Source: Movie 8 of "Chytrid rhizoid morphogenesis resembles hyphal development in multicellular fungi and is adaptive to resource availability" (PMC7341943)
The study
The authors film living cells of Rhizoclosmatium globosum JEL800, a single-celled aquatic chytrid. Chytrids have a cell body (thallus) and threadlike, anucleate rhizoids used for attachment and feeding. The authors use 3D confocal imaging over time to ask how rhizoids develop and whether development depends on available resources.

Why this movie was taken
It is the carbon-replete condition, to be set against cells given no external carbon. By the movie number and text, the medium contains 10 mM N-acetylglucosamine as carbon source; the frames carry no treatment label. Single panel: a greyscale 3D view inside a white bounding box, with x/y axes at lower left. The signal is most likely FM 1-43, the plasma membrane dye described in the methods. The clock, read as hours:minutes, runs from 01:00 to 44:30; 88 frames imply about 30 min per frame. The clock's zero point and the scale are not given.

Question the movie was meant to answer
How do the thallus and rhizoids of a chytrid cell change over time when external carbon is supplied?

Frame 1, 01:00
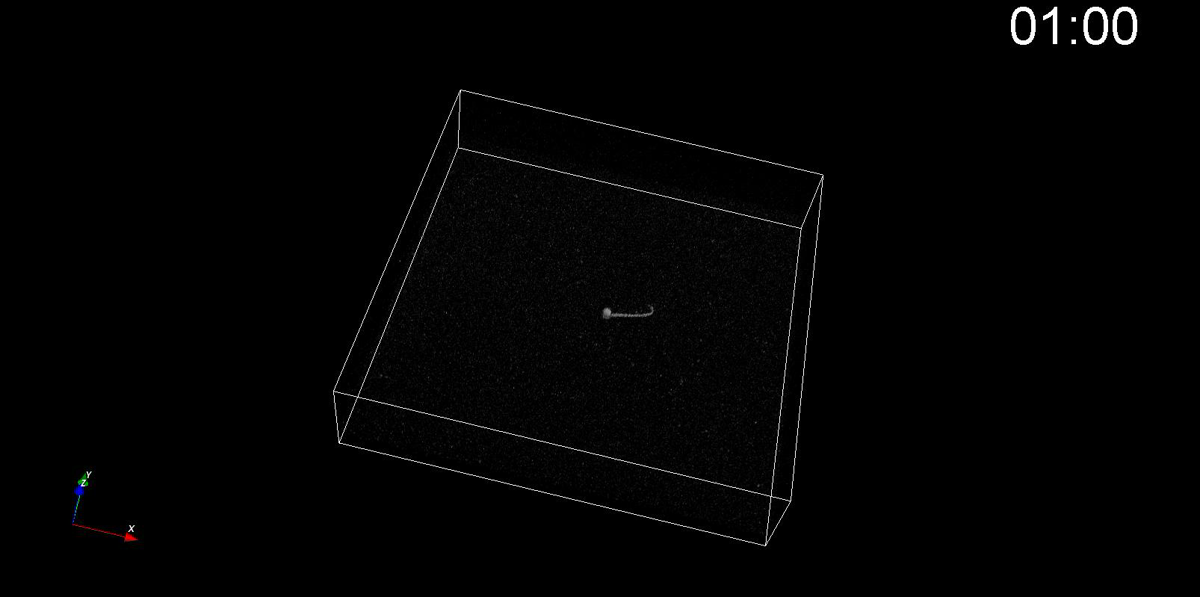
The subject is a single young cell of the chytrid *Rhizoclosmatium globosum*, which has probably just settled: a small rounded cell body carries one even, unbranched thread about five body-widths long and hooked at its far end. The thread is most likely the zoospore's flagellum, still outside the cell, since this species normally draws its flagellum into the body over about 2 h [PMC12659703] or sometimes sheds it [PMC8887899]. A first germ tube would look similar in one frame, and only growth or its absence would separate them. No rhizoid can be recognised with confidence yet.

In chytrids generally, the settled cell builds a chitin-containing wall and sends out a germ tube that becomes the rhizoid. The cell body houses the nuclei and later enlarges into a sporangium that releases new zoospores, while the anucleate rhizoids anchor the cell and take up nutrients. The membrane dye, most likely FM 1-43, would outline body, flagellum and rhizoid alike.

The medium should supply N-acetylglucosamine, a chitin monomer usable as both fuel and wall precursor, so the experiment asks how a fed cell divides its growth between thallus and rhizoids.

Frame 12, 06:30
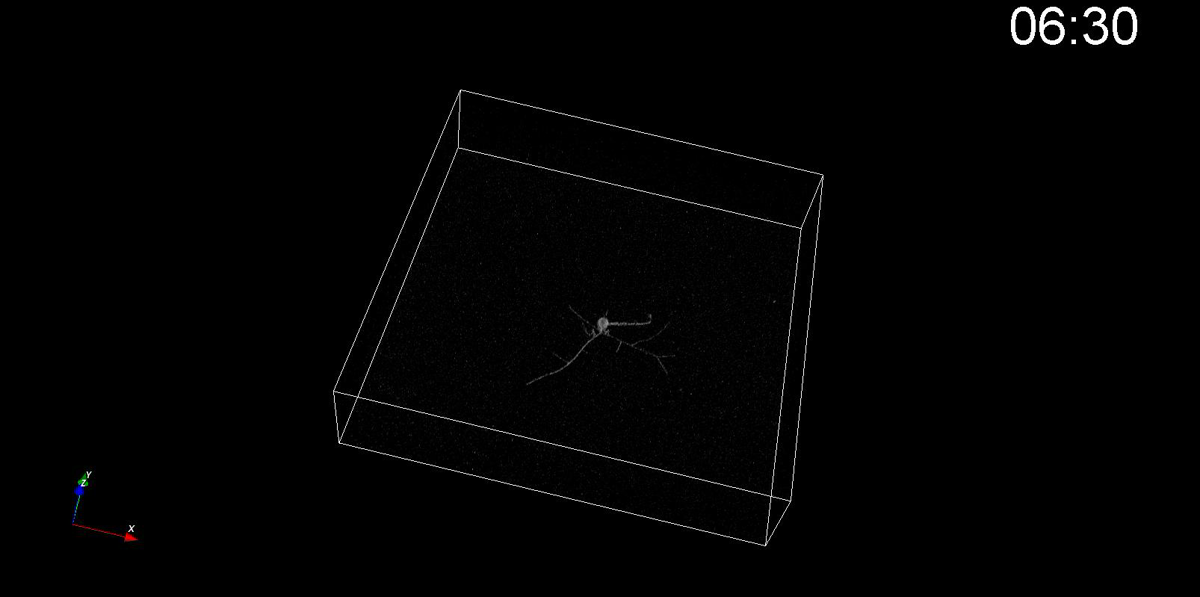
The cell is building its feeding system by sending out rhizoids on the side opposite the hooked thread and then branching them. Short outgrowths appear there by 02:00; by 04:00 two long rhizoids dominate, and both can be traced to one short stalk under the body. The thicker one then lengthens more slowly while side branches multiply, and the other carries short laterals and a forked distal end by 06:30. The cell is therefore adding growth sites along existing rhizoids, probably by setting up new polarized zones of vesicle delivery and chitin synthesis. Branching adds absorptive surface close to territory already reached. The body has widened only about 1.3-fold, so most visible surface growth is still going into rhizoids.

The young rhizoids are not yet held firmly. Between 03:00 and 03:30 the rhizoid pointing away from the thread is replaced by a long one well over 40 degrees away, probably the same rhizoid swung round, so part of this early change is movement and only part is growth.

The hooked thread keeps nearly the same length and shape throughout, which fits a persisting zoospore flagellum better than a growing rhizoid. An arrested germ tube remains possible; an axoneme marker would decide.

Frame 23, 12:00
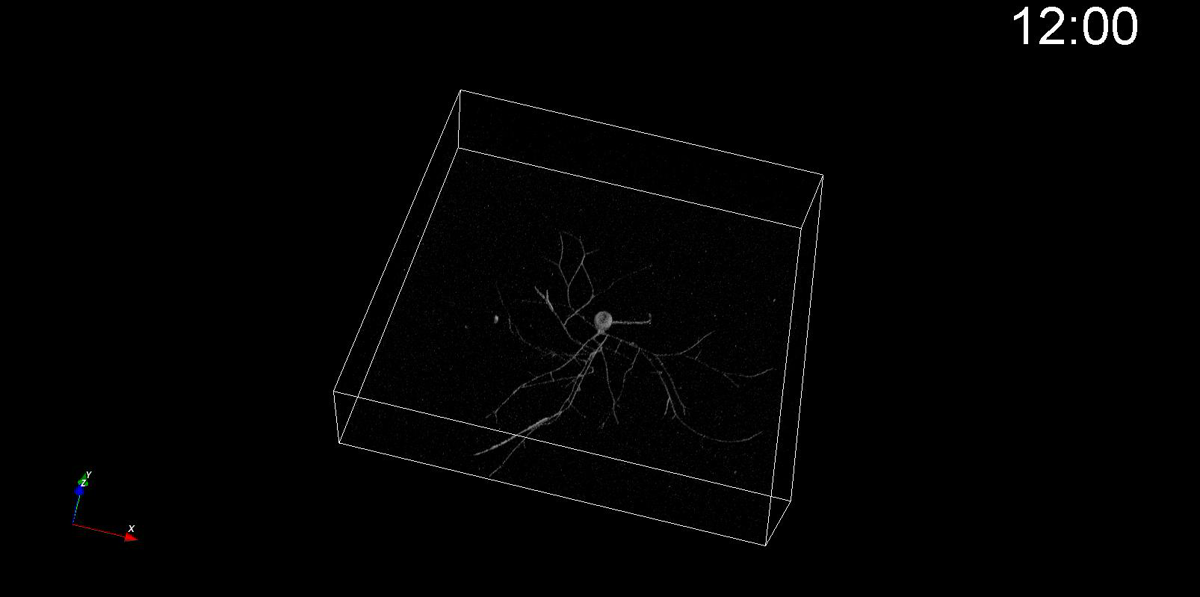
The cell is now growing on both fronts, expanding its feeding network and swelling its body. The tips seen continuously advance modestly, yet between 09:00 and 10:00 two long rhizoids appear within single half-hour intervals, already more than ten founding-cell widths long and, in one case, branched. Tips that can be followed advance about one founding-cell width or less in that time, so these rhizoids probably grew partly outside the imaged volume or settled into it. By 12:00 repeated forking and side-branching have filled much of the space around the body. Each branch adds another growing tip, so total length can accelerate without any single tip speeding up. Several main axes also look thicker, probably widening as they carry material between the tips and the body.

The body has grown roughly 1.6-fold in diameter since 06:30, about fourfold in volume if spherical. Growth of both parts together suggests the cell is assimilating carbon beyond its zoospore reserves, although vacuole swelling could contribute. Nuclear division probably accompanies this but is unlabelled.

The rhizoids still converge on the short basal stem, and the hooked thread remains unchanged, consistent with a structure that does not grow.

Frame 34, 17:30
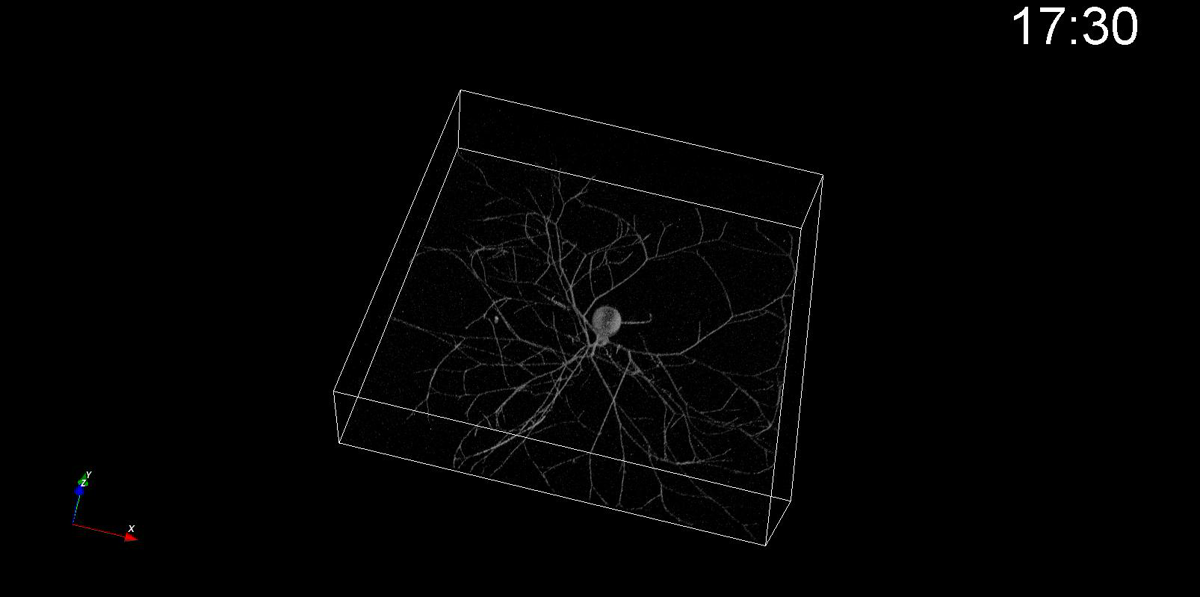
The cell has moved into rapid growth of both parts, first extending its rhizoids outward and then filling the gaps between them. Long axes lead until about 15:00. From 15:30 side branches multiply along existing axes, most densely on the side away from the hooked thread. Rhizoids now reach the edges of the imaged volume, so total growth is probably underestimated. Crossings in this projection need not be fusions.

The body has widened by roughly another 1.6-fold in 5.5 h, the same proportional gain as in the previous 5.5 h, so it is growing at a steady, near-exponential pace. The resolved rhizoid length also rises roughly fourfold, much like the body's volume if it is spherical. The larger network is probably importing more N-acetylglucosamine, which supports both sporangium and new tips, though this movie alone cannot show that dependence.

The basal stem has swollen into a bulb, probably the apophysis known in this genus, and the main axes nearest it have thickened, as expected if they are trunk routes carrying material between tips and body. In this species the apophysis shows dynamic membrane traffic linking rhizoids and body [PMC8887899]. The hooked thread's far end stays put while the swelling body advances over its base, again unlike a growing rhizoid.

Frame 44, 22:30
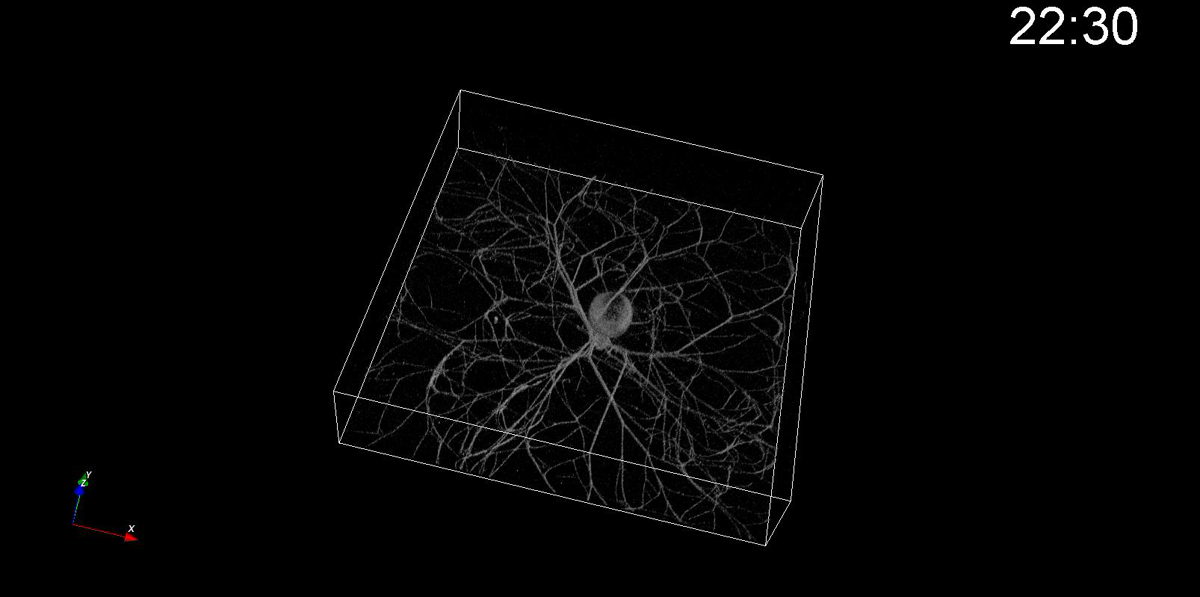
The cell is now filling in its feeding network and enlarging its sporangium in parallel. New fine branches thicken the mesh everywhere, and from about 21:00 they invade the formerly empty sector beside the hooked thread, so the cell has begun using space its pioneering axes had bypassed. The resolved rhizoid length about doubles. The body widens steadily, about 1.5-fold in 5 h (over threefold in volume if spherical), close to its earlier proportional pace, so carbon supply does not yet appear to limit it.

The apophysis and the trunks joining it thicken further, probably because they carry the traffic of an expanding network. One set of parallel rhizoids bows apart between 18:30 and 19:00 and stays bent; that is too abrupt for branching alone and probably reflects buckling or displacement.

The thread's straight shaft can still be followed at 22:30, in its original place, although its hook is by then lost among new branches. The swelling body covers more and more of its base while the exposed end neither extends nor branches, which further supports a flagellum or other structure that does not grow.

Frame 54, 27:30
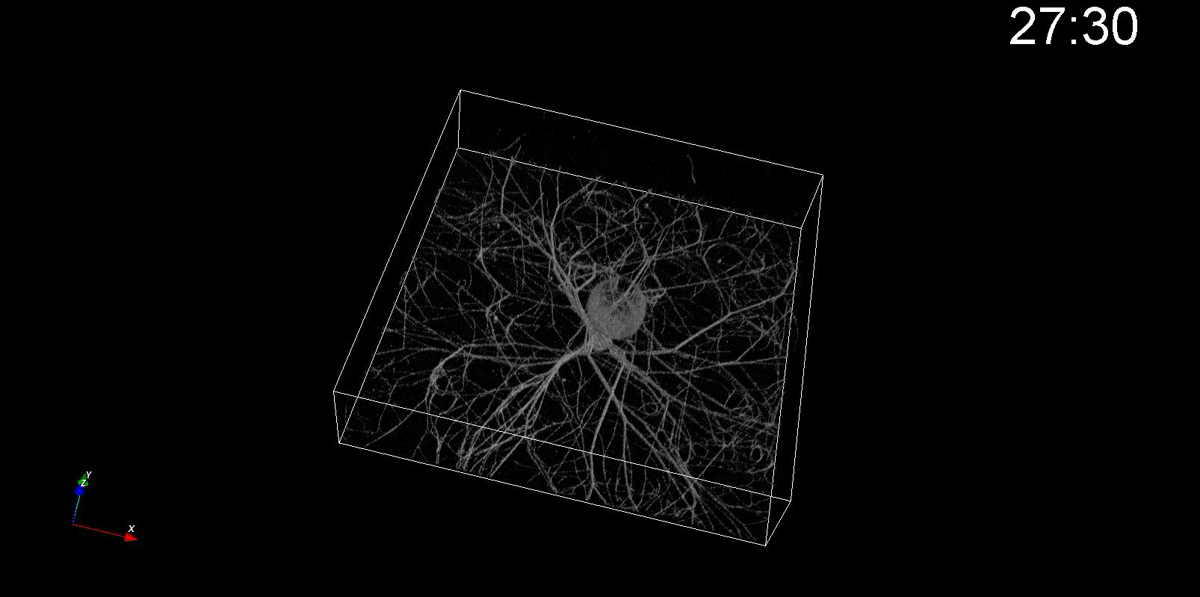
The cell is still feeding both sporangium growth and rhizoid growth, but the sporangium's proportional expansion is easing. Its diameter rises about 1.35-fold in 5 h (roughly 2.5-fold in volume if spherical), against 1.5-fold before. The absolute gain in width is similar, so wall and membrane are still being added to a larger surface, and this is not clear evidence of carbon shortage. No discharge or division into zoospores is visible, so the sporangium is probably still in its growth phase.

New rhizoids increasingly follow old routes. The axis crossing the sporangium gains parallel companions, and the trunks on the apophysis side become broad, multistranded tracts, while short, stout branches crowd the sporangium's flanks from 23:30. The trunk thickening I credited to widening is therefore probably partly bundling of separate rhizoids. Branching near the base probably adds uptake surface close to the sporangium, while most established axes stay in place. Tips beyond the imaged volume remain uncounted.

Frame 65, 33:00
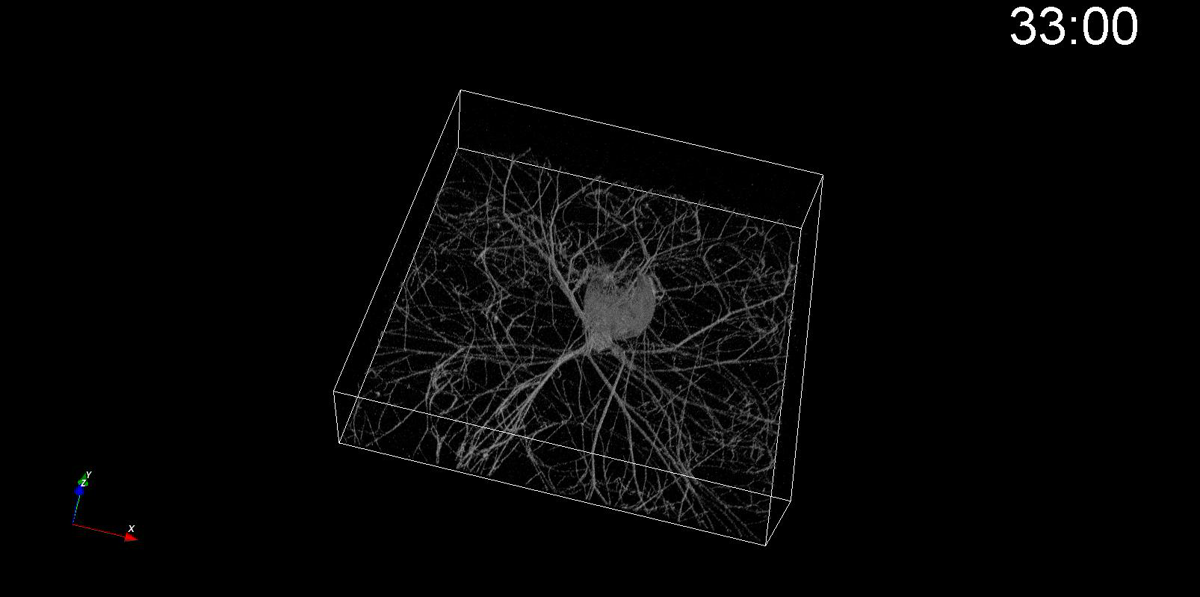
The cell enlarges its sporangium until about 30:30 and then stops widening for the rest of this interval. Its width rises about 1.2-fold, and nearly all of that comes in the first 3 h. Rhizoid expansion fades at the same time: resolved length rises only about a tenth, the main routes stay in place and fine branches are added modestly. Both parts therefore slow together, which could mark a switch toward sporangium maturation or a falling carbon supply. No zoospore cleavage or discharge is visible.

By 31:00 the sporangium seems to bulge on either side of the rhizoid bundle crossing it, giving a notched, heart-like outline. A dark patch has marked this face of the body since at least 17:30, and near 30:30 a faint rim still closes the outline around the dark windows, so the notch is probably a gap in membrane signal over a rounded surface. A wall held back where rhizoids press on it, or uneven wall synthesis, remains possible. Between 31:00 and 33:00 the crossing strands fade into a more uniform surface signal while their outer parts persist, so they are more likely masked than lost.

The apophysis broadens slightly, as it would if it still handled traffic between the network and the sporangium.

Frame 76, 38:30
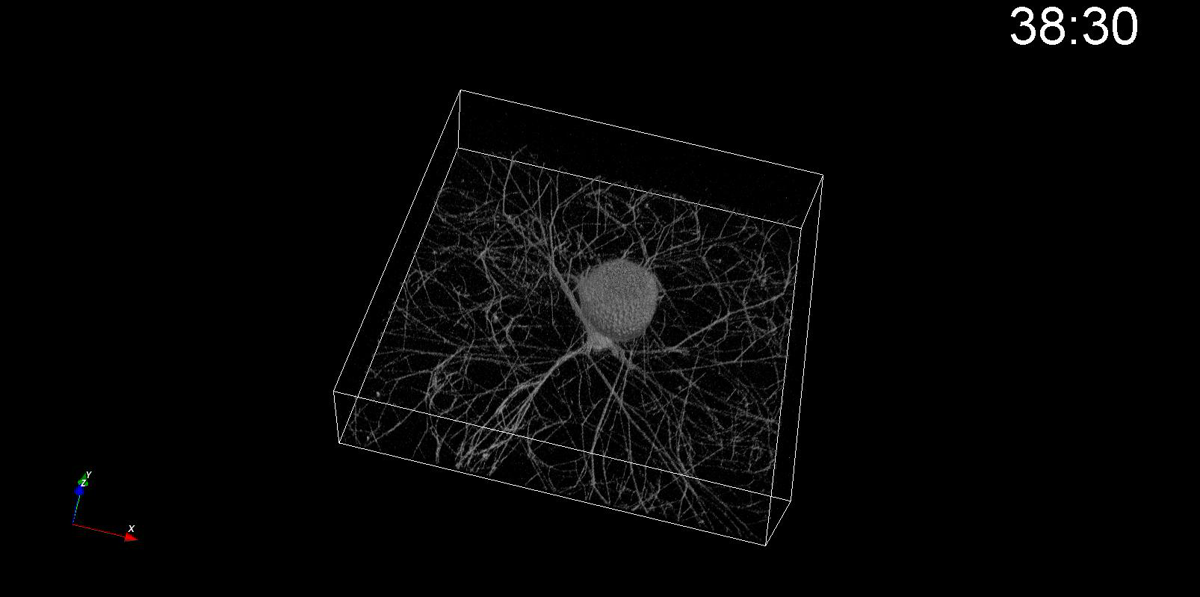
The sporangium stays almost constant in width until about 36:00 and then changes its surface as it resumes slight growth, probably as it moves from feeding toward making zoospores. Of its roughly 1.1-fold widening in 5.5 h, most comes after 36:30. At 34:00 and 35:00 strands and dark gaps can again be seen on its face, but by 36:00 it is a nearly smooth, round body set off from the apophysis. A signal gap that closes in about an hour with little change in width fits filling-in of membrane signal better than a notch that grew out.

From 37:30 the smooth signal turns granular, and by 38:30 it is cobbled throughout. In this species, internal membranes cleave the multinucleate cytoplasm into zoospores [PMC8887899], and the dye could pick out those new boundaries. Cleavage is thus a possible cause, although the grains repeat at only about half the width of the founding cell, so vesicle accumulation, surface wrinkling or rendering texture could look the same. No zoospores have left.

The main rhizoid routes persist, but resolved rhizoid length drifts down by about a tenth. The network is being maintained at best; some fine branches may be withdrawing or simply losing dye signal.

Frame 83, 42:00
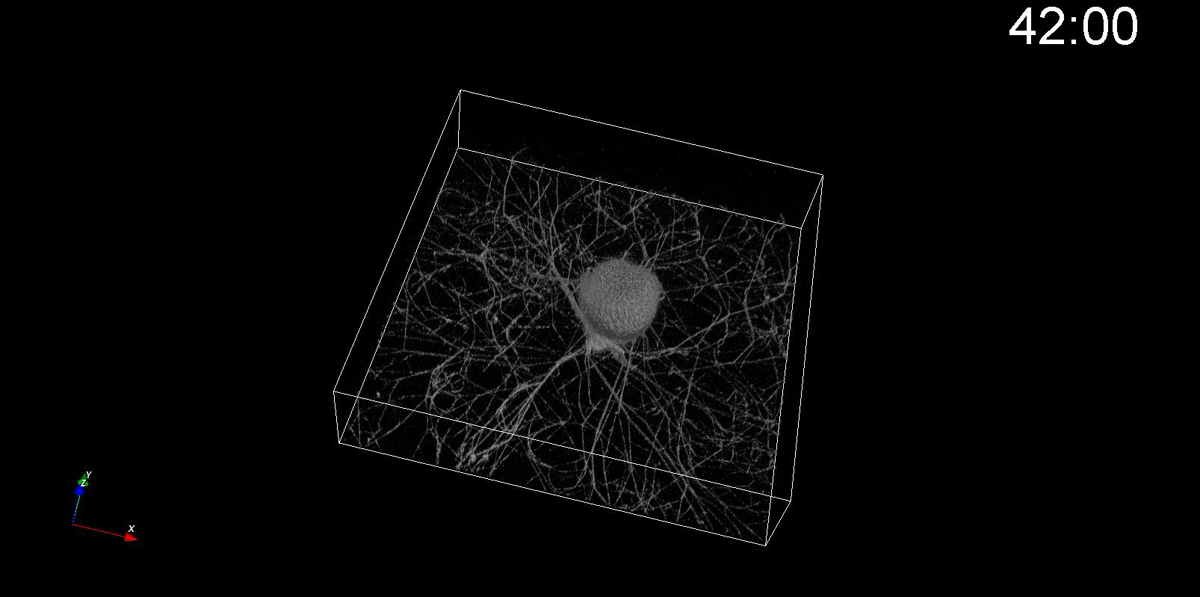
The cell has entered a near-plateau, holding a large sporangium on an established rhizoid network with no sign of zoospore release. The sporangium widens only about 1.04-fold in 3.5 h. Its granular signal persists with unchanged grain size and never resolves into separate bodies. That weakens my cleavage reading: one zoospore per grain would imply far more spores than the 82 counted in a reconstructed sporangium of this species [PMC8887899], although sporangia differ in size, so vesicles, surface texture or rendering noise now look at least as likely. Cleavage could still be under way below the surface, out of reach of this view.

No discharge papilla can be identified. The small projection on the flank away from the main trunk is a looped rhizoid branch that was already there before the sporangium reached this size.

The rhizoids are not wholly static. From about 41:00, fine laterals thicken beside the main trunk passing the sporangium and its strands spread apart. The cell is therefore probably still investing a little in local branching near its base, though displacement of existing strands would also contribute. Elsewhere the network shows no net extension.

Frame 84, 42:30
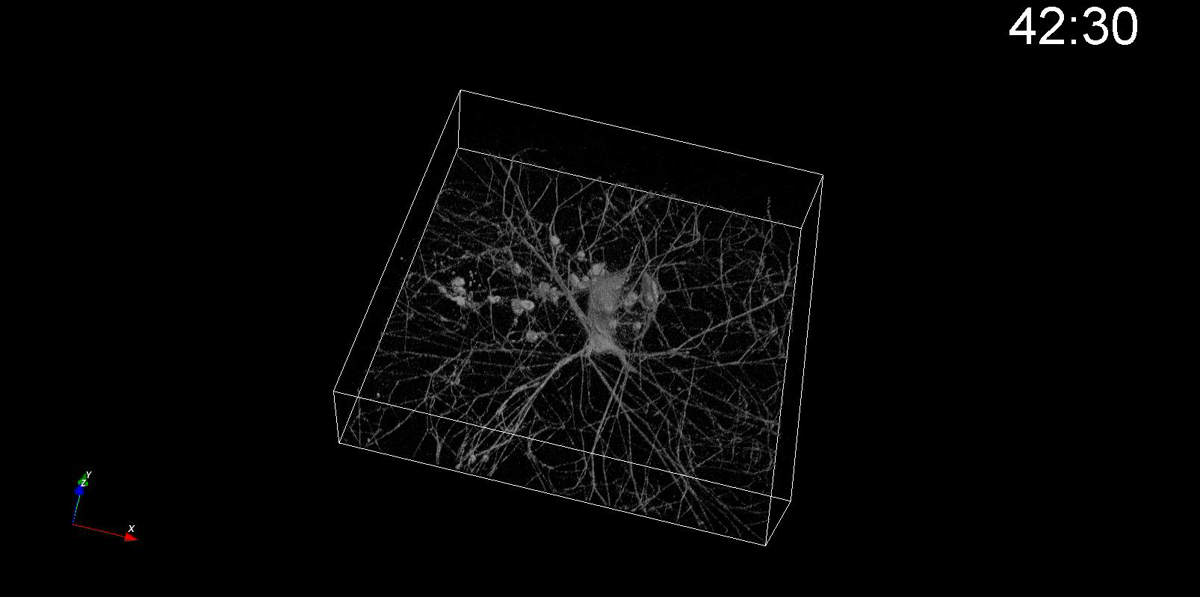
The sporangium has emptied within one 30-minute interval, most probably by releasing zoospores. Its rounded, granular dome has been replaced by a collapsed sheet still joined to the apophysis and a separate curved remnant on the opposite flank, probably its wall. About twenty rounded bodies, some with membrane-bright rims, now lie singly or in clumps, mostly beyond the main trunk, with a few between the remnants. Most are about as wide as the founding cell was at 01:00, which supports their being zoospores. Each is about a ninth to a tenth of the sporangium's width, so the sporangium could have held hundreds; most have probably swum away. Bursting into cytoplasmic fragments remains possible, as no flagella are resolved and a few much smaller specks lie among the bodies.

Cleavage had therefore probably finished unseen during the plateau, although the fine surface grains were not individual spores. Zoospores of this species normally leave through a pore opposite the rhizoid base [PMC8887899], but the two separated remnants leave the exit unclear here, and swimming could have redistributed the bodies.

The rhizoids and apophysis persist, but the trunk has straightened and the tangle beside it has thinned, probably because the swollen sporangium no longer presses on them.

